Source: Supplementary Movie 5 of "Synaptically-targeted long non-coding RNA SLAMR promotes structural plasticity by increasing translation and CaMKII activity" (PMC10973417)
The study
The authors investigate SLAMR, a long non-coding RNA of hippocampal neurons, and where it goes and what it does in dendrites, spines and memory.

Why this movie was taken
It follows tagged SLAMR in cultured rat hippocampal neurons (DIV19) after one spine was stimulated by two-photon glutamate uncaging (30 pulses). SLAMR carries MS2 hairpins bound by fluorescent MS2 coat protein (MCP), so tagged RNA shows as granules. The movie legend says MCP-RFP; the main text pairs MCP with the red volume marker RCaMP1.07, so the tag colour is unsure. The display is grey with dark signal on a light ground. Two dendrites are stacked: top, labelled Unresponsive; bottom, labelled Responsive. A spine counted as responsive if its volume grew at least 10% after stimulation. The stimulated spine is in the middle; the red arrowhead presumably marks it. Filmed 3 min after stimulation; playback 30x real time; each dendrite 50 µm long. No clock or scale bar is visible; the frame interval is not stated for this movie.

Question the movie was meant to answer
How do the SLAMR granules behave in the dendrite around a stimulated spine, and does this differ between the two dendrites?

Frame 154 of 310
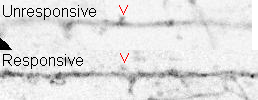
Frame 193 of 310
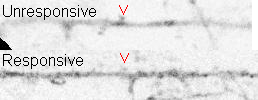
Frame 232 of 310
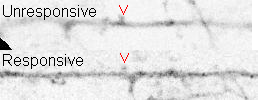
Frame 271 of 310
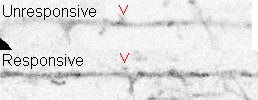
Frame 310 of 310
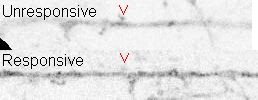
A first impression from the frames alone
One SLAMR granule makes a late directed approach toward the stimulated spine. Seen: after about 250 frames with no traceable long run, a compact granule enters the visible segment and advances about 7.5 µm past stationary neighbours. A spot, probably the same granule, later covers about 10 µm more in the same direction. Established: steady one-way travel of this kind fits motor-driven RNA transport on microtubules. Inference: the spine as target, since one run in either direction could occur by chance and there is no pre-stimulation record. The late start could reflect a delayed signal or simply rare traffic.

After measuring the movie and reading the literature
One RNA granule stops short of stimulated spine
In one responsive dendrite, one tagged SLAMR granule enters late, runs toward the marked spine, pauses, runs again and parks about 4.5 µm short of it; the paper already plots this track, and one such trip cannot show that the spine attracted it.

The key test, runs toward and away before and after uncaging, cannot be made here: this file starts 3 min after stimulation, and none of the four other movies opened has uncaging. What follows is one granule in one dendrite.

RNA granules in dendrites mostly rest and sometimes run. In the responsive dendrite one compact spot enters at frame 254, 24 µm from the marked spine, moves about 9 µm past fixed neighbours, rests at 15.5 µm for 16 frames, moves about 11 µm more, and rests at 4.65 µm from frame 301 to the end. Drift and repeated frames do not explain it. Both runs very probably belong to one granule: extra signal appears at the resting place as run 1 ends and is gone as run 2 starts (1.64 against at most 1.05 in other windows), though the spot dims along the way. No other run stands out here, and none in the unresponsive dendrite, where injected copies are found 8 of 8 times even at a quarter of the brightness.

Did the spine draw it? Untested. For ordinary traffic: long runs occur in 5 of 5 unstimulated full-length SLAMR dendrites, and in 0 of 2 MCP-alone dendrites, but they are frequent in only 3 of the 5. Interrupted tracks are a regular class in Fig. 2. A granule entering a spine-centred window must first head toward the spine (inference). Against: none of 253 overlapping unstimulated windows had two toward runs and none away, as here. Since both runs here are one granule and the busy dendrites hold many, that comparison is not decisive, but it stops me calling the one-way pattern common. The granule also stops outside the paper's own 2.5 µm docking limit, with ten frames of rest recorded. I put ordinary transport at about 70% and recruitment at about 25%.

The paper already has this. Supplementary Fig. S3I is this dendrite's kymograph, with arrowheads on both runs; S3H shows no moving track. Fig. 3N reports about 2 against 0.2 granules moving toward, six neurons each: that group result, not this movie, is the evidence for recruitment. The nearest outside paper opened is on Rgs4 mRNA, with interrupted runs and more granules near uncaged spines. What is left is small: the two arrowheads mark one granule. Methods end a track at a stop, so splitting could raise a count; whether it did in Fig. 3N is unknown.

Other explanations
1. Spine-directed recruitment (about 25%). For: published about 2 versus 0.2 granules toward, n=6 each, p=0.0276; one-way pattern absent from 0 of 253 unstimulated windows; stop inside the paper's 5 µm region. Against: n=1; parked for only 10 frames; 4.65 µm is outside the paper's own 2.5 µm docking limit (Fig. 2L); an equal pause 15.5 µm away; other unstimulated protrusions near the stop (picture).
2. Two granules (about 4%). For: two arrowheads in S3I; dimming from 12.8 to about 8-10. Against: on/off signal at the pause site.
3. Drift, noise or repeated frames (under 1%): checks.
4. Late start as a timed signal: cannot tell from one event.

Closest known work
PMC10973417 (source, opened in passages): same dendrite and track, already plotted. Left over: that the two marked runs are one granule, and where it stops.
PMC6639396 (Rgs4, opened in passages), nearest outside paper: same MS2 method, interrupted and bidirectional runs, about 3 more granules within 5 µm of an uncaged spine at 40-45 min; differs in RNA and time.
PMC10946522 (beta-actin and Arc, opened in passages): run-and-rest, about 1 µm/s, both directions; global bicuculline.
PMC10914971 (BDNF, opened in passages): granules become confined near spines after chemical LTP.
PMC8020670: abstract only.

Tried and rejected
Drift, repeated frames, bleaching. A second slow approach. Two granules. Blind search in the unresponsive dendrite. My own first wording that unstimulated dendrites make this unremarkable was narrowed after a check (0 of 253 windows with two toward and none away). Limits: run counts are automatic, windows overlap, granule load, contrast, age (DIV15 versus DIV19) and length differ (movie 4 has 254 frames); soma side is unmarked, so anterograde or retrograde is open. Deletion mutants also show runs (14 and 8) and KIF5C-knockdown dendrites show few (9, mostly weak, and 2).

